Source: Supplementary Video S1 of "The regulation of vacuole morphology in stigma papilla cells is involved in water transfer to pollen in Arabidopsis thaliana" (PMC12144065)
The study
Papilla cells are the long cells on the tip of the stigma that receive pollen and supply it with water. The authors film the vacuoles of living papilla cells by confocal microscopy, with and without pollen, after chemical treatments and in a mutant, and compare this with how pollen hydrates.

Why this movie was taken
It is the basic description of an untreated papilla cell without pollen, in the Col-0 (wild-type) background. The plant carries 35Spro-TTS::GFP, which puts GFP on the tonoplast, the membrane around the vacuole (green); vacuole interiors are unlabelled and look dark. Single panel, one colour. The cut pistil stands in agar with its papilla cells against the cover glass. Five planes 1 µm apart were taken every 10 s; the paper's figures use the middle plane, and the movie probably does too. In the matching figure the cell tip is at the top. 60 frames, printed clock 0 to 590 s. Scale bar 10 µm.

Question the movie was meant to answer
What do the vacuoles of an unpollinated papilla cell look like, and do their shape and arrangement change over about 10 min?

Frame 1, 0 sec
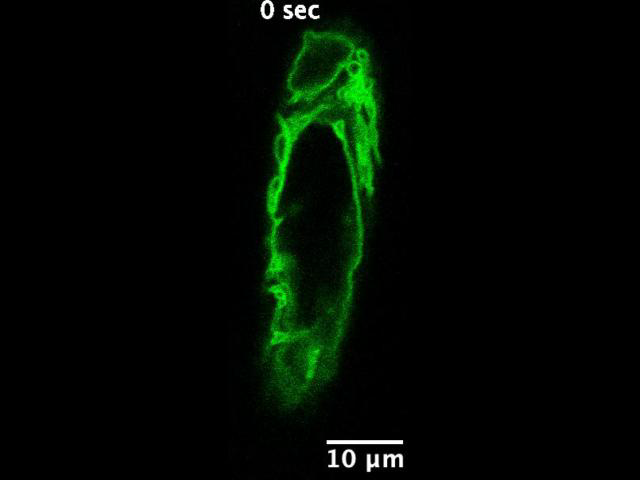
A stigma papilla is a single elongated cell that must hand water to a dry pollen grain, and most of its own water sits in its vacuoles. The tonoplast bounds that store: in plant cells generally, its aquaporins and ion transporters govern water exchange with the cytoplasm and support turgor, while actin-driven streaming and membrane fusion can reshape it. TTS::GFP marks this membrane, so the cytoplasm and plasma membrane are inferred only from the spaces it leaves. With no pollen present, the movie tests whether the resting vacuole system is fixed or constantly remodelled.

At the start the system is already subdivided. One large vacuole, nearly 30 µm long, fills the cell body and presses the cytoplasm into a thin layer along the sides. A second, angular vacuole about 8 µm across occupies the tip, separated from the first by a cytoplasmic bridge carrying further tonoplast. Along one flank below the tip, tonoplast is densely packed into narrow, elongated compartments or folds, with two vesicle-like rings 1–2 µm wide above them; small loops line the opposite side. The packed membrane is probably also why TTS::GFP is brightest there. One optical plane cannot show whether these compartments connect out of plane, and one time point says nothing yet about motion.

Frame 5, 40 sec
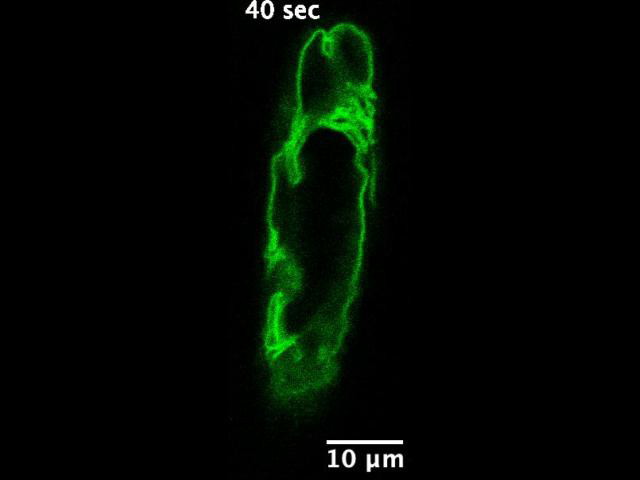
The resting vacuole system is not fixed: within 40 s, and without pollen, the papilla reshapes its tip vacuole and redistributes the folded tonoplast while the main vacuole stays largely intact. By 20 s the angular tip vacuole has become two-lobed, its new lobe occupying the flank where the vesicle-like rings had been; by 40 s it spans nearly 10 µm, with a tonoplast fold dipping inward at the apex. This could reflect fusion with small neighbours, or swinging of an already connected lobe into the plane; no fusion is resolved.

The packed membrane shifts from the flank into the cytoplasmic bridge, and a fold there pushes into the main vacuole, lengthening between 30 and 40 s. The upper loops on the opposite flank disappear, while a narrow compartment forms near the base. Such micrometre-scale changes every 10 s, differing between regions, argue against whole-cell drift and probably reflect actomyosin-driven streaming pulling on flexible tonoplast.

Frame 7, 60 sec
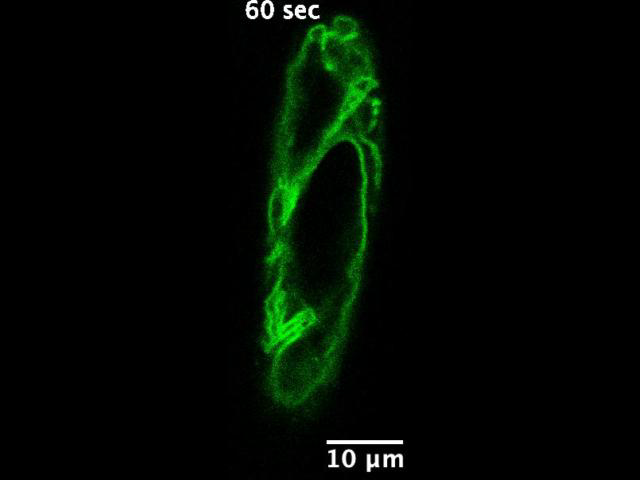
The papilla keeps repartitioning its vacuole space, now by shifting the boundary between its two main vacuoles. At 40 s they met across a thick, roughly transverse tangle of tonoplast; by 50 s this has drawn out into a narrower oblique band, and by 60 s the tip vacuole reaches down one flank to almost 20 µm long while the main vacuole tapers beside it. A straightened band suggests a cytoplasmic strand under tension, probably along actin bundles, though actin is not labelled.

The fold that had entered the main vacuole now lies near the flank and encloses a lens-shaped pocket, either pinched off or still connected out of plane. Near the base, a multilayered fold lengthens into the lumen from about 4 to 7 µm. At the apex, the newer lobe loses its clear outline and a ring about 3 µm wide appears. That lobe's short life favours a mobile, perhaps connected, compartment over stable fusion.

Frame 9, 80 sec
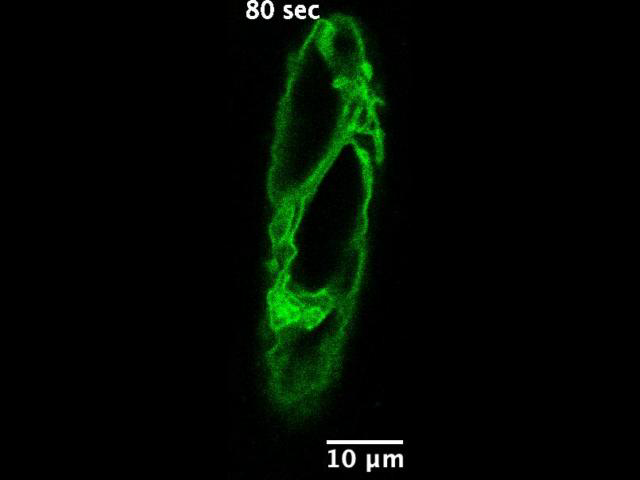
The papilla now builds up its peripheral compartments while the oblique partition between the two large vacuoles persists, so some boundaries outlast the rearrangements around them. Near the base, the finger-like folds collapse into a pointed cluster by 70 s and then a shelf of small, tonoplast-bound compartments about 9 µm wide. The shelf almost crosses the main vacuole, but a gap of 1–2 µm remains at the far flank, so this plane shows constriction, not division.

Where the partition meets the upper flank, tonoplast becomes wavy, then a mesh of strands, while the main vacuole's rounded end sharpens. This would fit cytoplasmic strands pulling on it, though crowding by neighbouring compartments could do the same. The lens-shaped pocket now belongs to a chain of flank compartments. At the apex, the 3 µm ring is gone by 70 s and the lobe is sharply outlined again, favouring movement through the plane over loss by fusion.

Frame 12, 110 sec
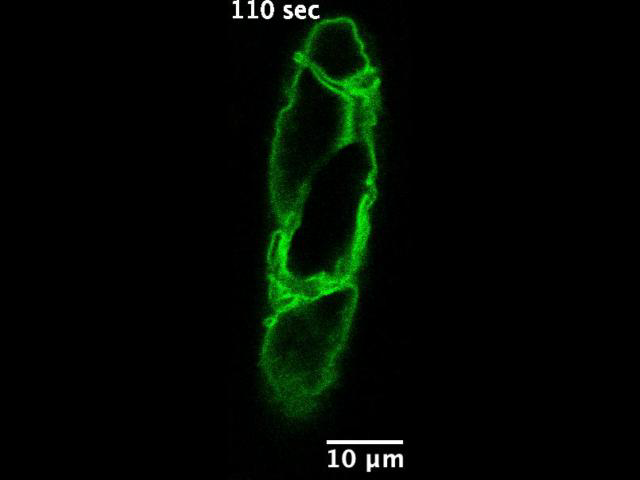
The papilla now completes a partition across its main vacuole in this plane and enlarges a separate compartment at the tip. The basal shelf stays packed with small tonoplast rings at 100 s, while a diffuse wedge of membrane thickens along the opposite flank. By 110 s the two meet in an oblique, multilayered septum about 11 µm long, closing the gap noted at 80 s. Growth from both sides suggests cytoplasm and folded tonoplast gathering into a bridge, though the wedge's blur suggests that part of it is a tilted sheet entering the plane. Whether the lumens still connect above or below is unknown.

The apical lobe widens steadily from about 4 to 8 µm, and by 110 s two parallel tonoplasts separate it from its neighbour, as expected of two vacuoles with a thin cytoplasmic layer between. Meanwhile the older oblique partition fades through its middle, from tilting or opening, so its persistence at 80 s was only temporary.

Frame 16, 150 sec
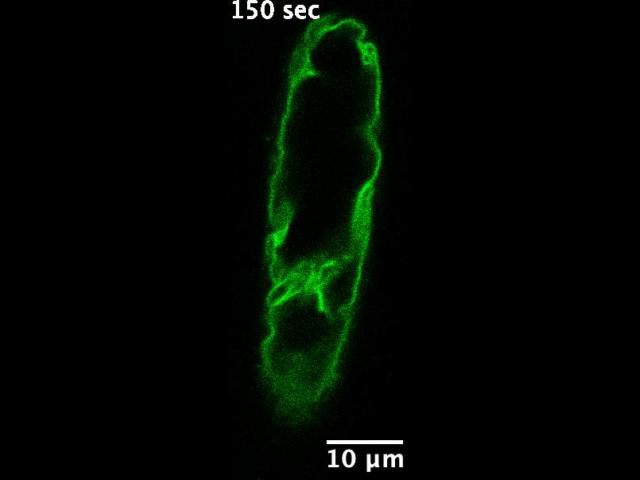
The papilla reverses much of its subdivision: the apical lobe, its neighbour and the main vacuole become one open lumen about 30 µm long in this plane. The partitions loosen by 120 s, and by 130 s both the apical one and the old oblique one are broken, leaving tonoplast stubs projecting from one flank. At 140 s the apical stub runs on as a faint sheet almost to the far flank; by 150 s both stubs are gone, and a short one stands on the opposite flank at the same level. A membrane cannot simply end in water, so each stub is probably the edge of a folded, double-membrane sheet with an opening beside it. An opening that changes sides fits a sheet tilting or sweeping through the plane better than one fusion event, although fusion could still have made it. Either way, the paired tonoplasts at 110 s need not have marked two separate vacuoles.

The basal septum first sharpens into an arch at 130 s, then turns diffuse toward one flank while a fold extends about 4 µm into the basal lumen. That side is probably tilting, but folded tonoplast still spans most of the cell's width. The flank compartments nearby merge visually into a smooth spindle, perhaps a membrane sheet lying flat in the plane.

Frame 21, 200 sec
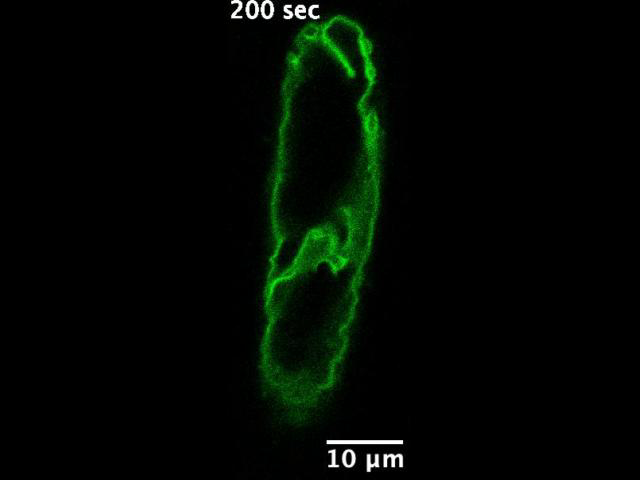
The papilla keeps its basal partition but continually refolds it, while a new tonoplast fold begins to subdivide the open lumen at the tip. The fold hanging into the basal lumen is gone by 170 s, as the septum's small rings and layers condense; by 180 s it is a thin oblique band on one flank, grading into diffuse membrane on the other. It then buckles toward the tip, forming an arch by 200 s whose even, intermediate TTS::GFP signal suggests a tilted sheet. The partition's folds turn over within tens of seconds, but a barrier remains in this plane, though openings elsewhere are possible.

At the apex, small lobes give way to a straight fold that lengthens from about 3 to 6 µm between 180 and 200 s. Its free end leaves the lumen continuous around it, so this is incomplete partitioning, not vacuole division. Its straightness suggests a sheet enclosing thin cytoplasm, perhaps stiffened or pushed by actin, though a sheet sweeping into the plane would also appear to grow.

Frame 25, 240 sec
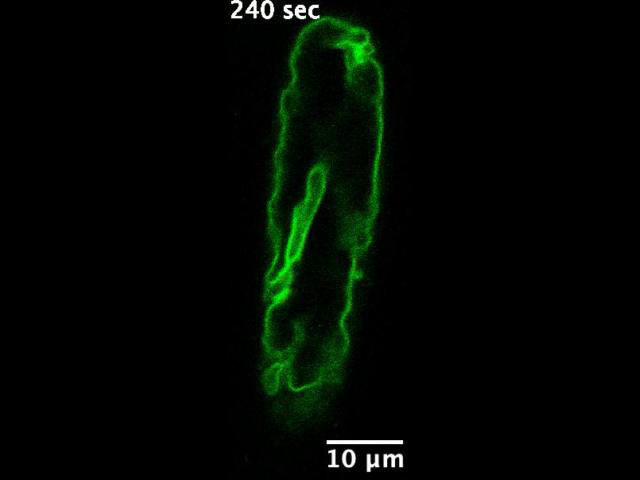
The papilla opens its basal partition in this plane and gathers tonoplast into a long finger inside the vacuole. The septum still reaches the far flank at 220 s as a blurred, probably tilted sheet, but that side fades while a compact finger about 9 µm long stands on the opposite flank at 230 s. By 240 s it is about 17 µm long, with a broad gap joining the lumens, so the barrier that persisted at 200 s was also temporary. Its paired tonoplasts and rounded end suggest an invagination containing cytoplasm. Nearly 1 µm/s is compatible with actomyosin-driven extension, though a sheet swinging into the plane could look the same.

At the apex, the straight fold thins, then vanishes by 220 s, leaving one bright dot near where its free end lay. This is probably a strand or the sheet's thickened rim crossing the plane, though an isolated vesicle is possible; the dot is gone by 230 s. Membrane then gathers on the nearby flank, while new folds outline small compartments at the base.

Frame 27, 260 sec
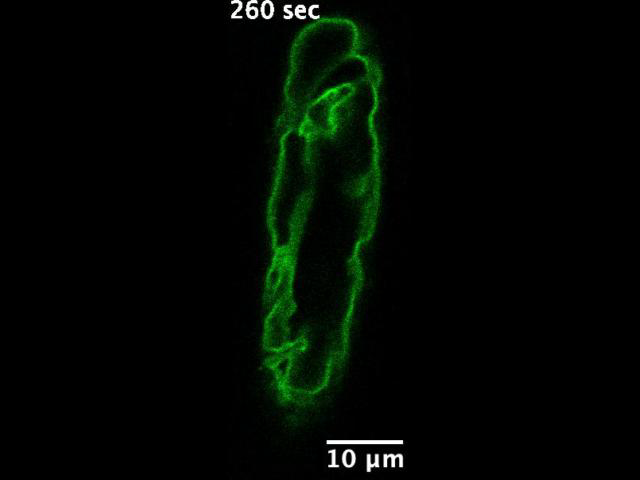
The papilla spreads the long tonoplast finger's membrane system up through the vacuole and partitions the tip again. At 250 s a bright dot about 2.5 µm wide and an 8 µm diffuse patch lie in the lumen, roughly in line with the finger. By 260 s a folded, angular body nearly 10 µm long occupies this region, with a faint trail toward the finger. This suggests one cytoplasm-filled strand or sheet weaving through the plane, so the rounded end I took at 240 s for an invagination tip may only be where it left the plane. A separate moving body remains possible.

At the apex, the gathered flank membrane is gone by 250 s; by 260 s a faint, probably tilted sheet outlines a compartment about 9 µm wide, and the flank tonoplast is indented beside it. Meanwhile the finger blurs, its base broadens into small compartments, and a basal fold extends about 5 µm inward. Cytoplasmic streaming probably drives these shifts.

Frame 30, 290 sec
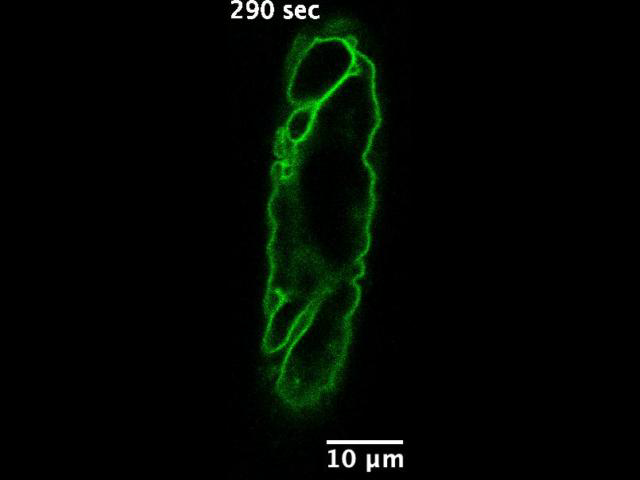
The papilla walls off its tip again, as the folded tonoplast near the apex is drawn into a taut partition. At 270 s the angular body of 260 s has given way to an oblique band containing small pockets and joined to a dense membrane patch on the flank. This favours a connected sheet or strand over a separate moving body. By 290 s most of the band is a straight, bright septum about 7 µm long, probably two closely apposed tonoplasts with little cytoplasm between them, perhaps under tension. It bounds a rounded tip compartment about 8 µm wide. Two pockets at 280 s are replaced by one oval about 5 µm long, by fusion, regrouping or movement through the plane.

The long finger blurs along its flank, then gives way to oblique folds near the base. By 290 s these outline narrow compartments and a new partition, which turns diffuse toward the indented opposite flank. That end is probably a tilted sheet, so complete separation is uncertain.

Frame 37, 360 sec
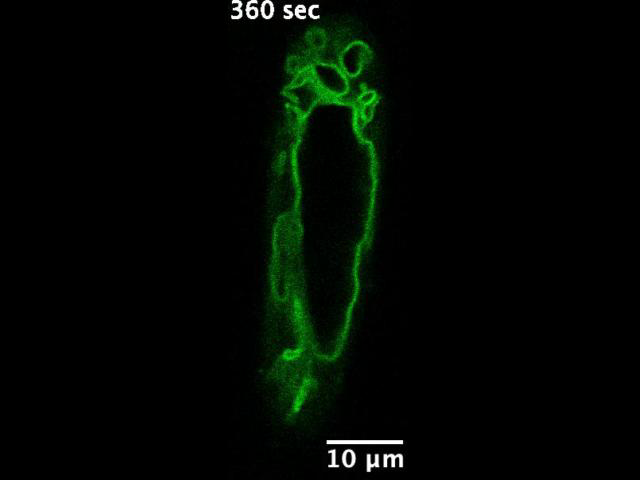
The papilla first opens almost its whole vacuole into one lumen, then rapidly crowds its tip with small compartments. The taut septum swings from oblique to transverse by 300 s, blurs from one flank at 310 s and is gone by 320 s. The basal partition also fades, leaving a lumen about 45 µm long in this plane at 340 s. Tilting or opening of a sheet explains this as well as fusion does.

Then the apex reverses: one rounded compartment about 8 µm wide at 350 s is replaced by 360 s by a cluster of rings and angular profiles, mostly 2–5 µm across, and the main vacuole retreats to about 33 µm. The spaces between them probably hold cytoplasm streaming into the tip. Fission within 10 s is possible, but a lobed, connected vacuole cut in cross-section would look the same. One flank tonoplast also shifts inward beside a flat, 11 µm membrane-bound compartment; a small focus shift may contribute.

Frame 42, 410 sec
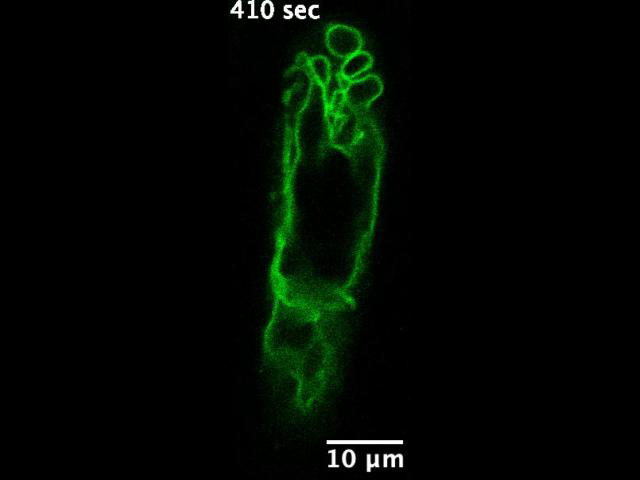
The papilla now drives its small tip compartments down toward the cell body while closing off its base, so the main vacuole shortens from both ends. The crowded tip lasts throughout, which weakens a brief focus shift as its cause. Its rings crumple into nested loops by 380 s and a dense tangle by 390 s, then open by 410 s into smooth, rounded profiles, mostly 3–5 µm across. Crumpled tonoplast implies spare membrane relative to enclosed volume; rounding could mean filling, or simply other parts of a lobed network entering the plane.

The tangle's lower point descends about 5 µm as a wedge, with a narrow arm of the main vacuole reaching up beside it by 410 s. Streaming cytoplasm probably carries the wedge. At the base, a rounded compartment forms by 400 s below a diffuse, probably tilted partition 7–8 µm above the vacuole's former end. The flat flank compartment blurs and is lost as the main vacuole broadens, suggesting that vacuolar space is redistributed rather than lost.

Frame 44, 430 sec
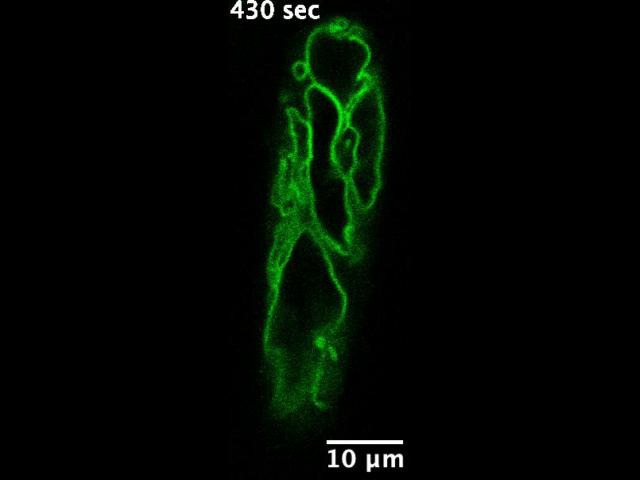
The papilla clears its crowded tip and repartitions the cell body lengthwise. By 420 s the rounded tip profiles have become a stack of flattened compartments, the lowest open along its inner side; by 430 s they are replaced by one lumen about 8 µm wide and 11 µm long. Rapid fusion could do this, but the open profile and the speed favour lobes of a connected vacuole rearranging through the plane.

The descending wedge becomes a tapered pocket holding a 2 µm ring, which shrinks to a dot. At 430 s the pocket lies where the partition between two elongated lumens splits around it, so it is probably cytoplasm trapped between their tonoplasts, and the ring a small vacuole or strand leaving the plane.

The diffuse basal partition is replaced by a sharper oblique one several micrometres tipward, above a tapered basal lumen now about 16 µm long. Streaming may have pulled it there, but a different sheet could have entered the plane. The base closure at 410 s was therefore another passing arrangement.

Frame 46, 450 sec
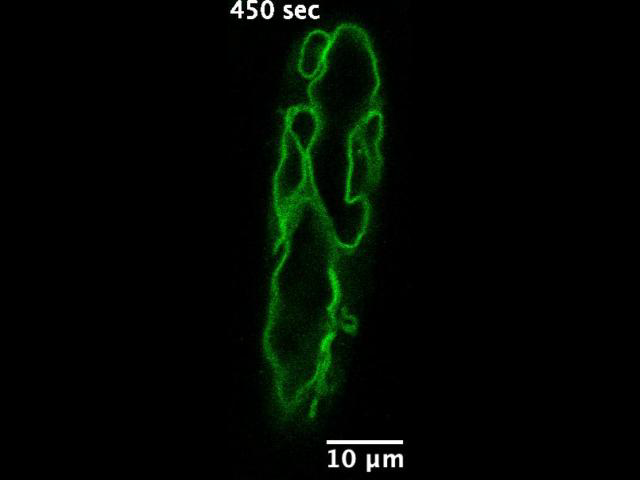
The papilla joins its upper vacuolar spaces into one lumen, then starts repackaging its edges. By 440 s the boundaries between the tip lumen and the two elongated lumens have given way to a lumen nearly 30 µm long in this plane. The pocket with the faint dot hangs into it like a drop with a free lower end. Continuous lumen around that end supports reading the pocket as a cytoplasmic finger wrapped in tonoplast. By 450 s it gives way to a stepped, membrane-filled compartment against the flank, probably pulled aside by streaming, although the plane may instead cut another part.

A fold about 3 µm long dips from the apex at 440 s; by 450 s an oval compartment about 6 µm long lies beside the tip lumen. The fold probably extended around a lobe, but fission is unproven. Below, the flank tonoplast passes through a diffuse, probably tilted sheet and resolves into two clear compartments.

The partition above the basal lumen bends but persists, while that lumen lengthens in this plane to about 27 µm, so reorganisation is regional.

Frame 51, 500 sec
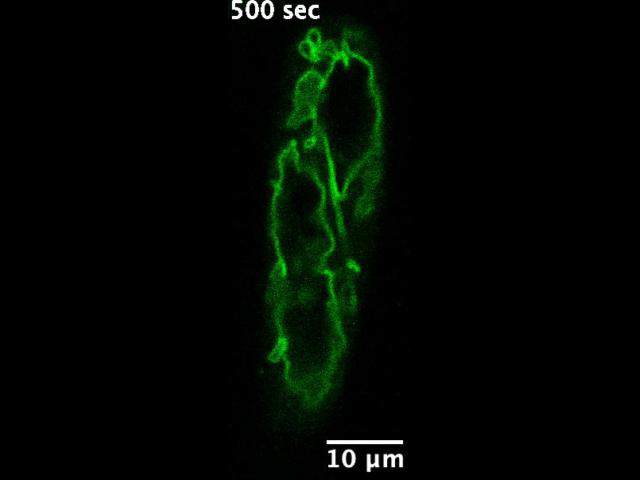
The papilla shifts vacuolar space between its two main lumens: the basal one reaches tipward while the upper one withdraws its lower arm. The oval compartment beside the apex is gone by 460 s and the tip lumen occupies its place, favouring a connected lobe, though rapid fusion would look similar. The two clear flank compartments become one oval, then dense folded membrane at 470 s; by 480 s the rounded end of the basal lumen lies there. That lumen is then about 31 µm long in this plane, by fusion, opening or displacement.

The lower arm opens freely into the upper lumen at 470 s, but at 480 s a bright tonoplast septum crosses its neck, and the arm instead continues tipward as a narrow lobe beside the upper lumen. By 490 s the septum is gone and the narrowed arm joins the upper lumen again. So brief a switch favours lobes of a connected vacuole and a sheet passing through the plane over true division. By 500 s the arm is replaced by a sharp point continuing into a straight strand about 5 µm long, perhaps drawn together as its contents moved tipward, although it could have left the plane. Meanwhile the apex wrinkles from 470 s, then gathers small rings as the lumen edge retreats 3–4 µm, probably as streaming cytoplasm collects there.

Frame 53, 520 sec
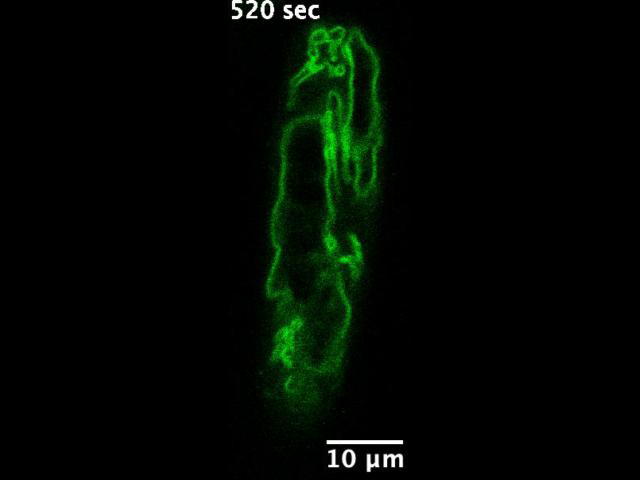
The papilla squeezes its upper lumen into a narrow tube as small compartments and cytoplasm spread beside it. At 510 s a tonoplast fold indents the tip end, and by 520 s the lumen has thinned from nearly 8 to about 3–4 µm while its tip end lies about 3 µm nearer the apex, so space is probably redistributed lengthwise, sideways or out of plane. The smooth flank patch of 500 s resolves into small rings by 510 s, supporting a membrane sheet lying flat over packed compartments. By 520 s rings crowd the apex above a 5 µm gap. The gap carries a faint TTS::GFP haze, brighter than the lumens even at the same distance from membrane, so it is probably streaming cytoplasm with unresolved tonoplast rather than open vacuole.

The basal lumen's tip, first a blurred arch, broadens and reaches about 3 µm tipward. A slender hairpin of tonoplast now stands between the lumens; with cytoplasm around it, it is probably a thin vacuole lobe. The straight strand reaches a bright flank body at 510 s, which becomes a branched tangle. Near the base, an inward fold gives way to crumpled membrane.

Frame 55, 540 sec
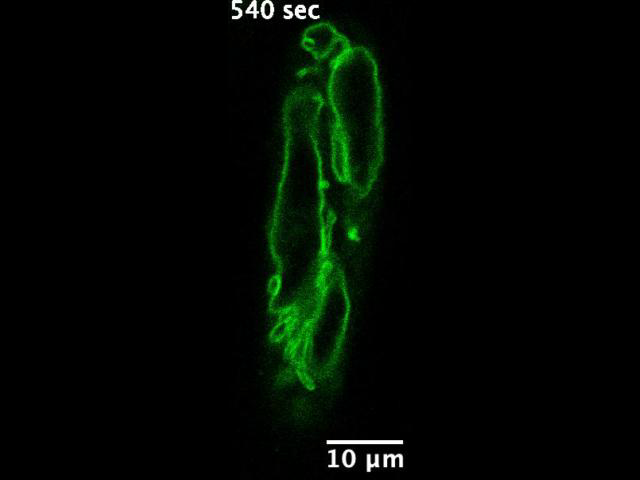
The papilla re-expands the squeezed upper lumen and divides the basal one again. The narrow tube widens from about 3.5 to 6.5 µm, mostly by 530 s, while shortening by 2–3 µm at its tip end, which favours redistribution of vacuolar space over lasting loss. At the apex, the crowded rings give way to an oval, then by 540 s to a compartment about 5 µm wide holding a small ring; fusion or a lobe moving through the plane could do this.

Between the lumens, the hairpin is replaced by a membrane mesh and an oval, then a slim closed profile along the upper lumen. Each large lumen now has its own tonoplast there, which supports reading the gap between them as cytoplasm and the hairpin as a vacuole lobe.

Near the base, the crumpled tonoplast unfolds by 530 s into packed oblong compartments. An oblique, partly diffuse partition appears beside them, sharpening at its tipward end by 540 s and outlining a lumen about 13 µm long. The branched flank tangle shrinks to a dot, probably as it leaves the plane.

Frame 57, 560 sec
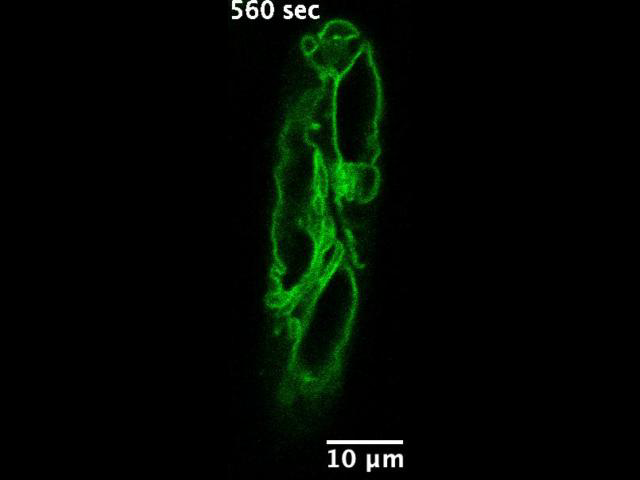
The papilla redraws both main partitions, sharpening the basal one and pinching off the lower end of its upper lumen in this plane. Near the base, the partly diffuse boundary becomes a rounded lumen end by 550 s, beside a multilayered band of tonoplast. By 560 s that lumen is wider and about 15 µm long, and the packed oblong compartments have largely given way to the band.

The band's tapered top advances about 9 µm tipward in the last 10 s, while a hooked strand trailing from the upper lumen reaches about 4 µm baseward. Opposite motions in neighbouring cytoplasm suggest bidirectional streaming along separate actin tracks, although tilting sheets could mimic either.

The upper lumen shortens from about 20 to 16 µm as a 5 µm compartment appears at its lower end. Their combined length barely changes, so septation or folding fits better than water loss. The lumen's tip becomes angular, as if pulled taut, while the apex is partly subdivided.

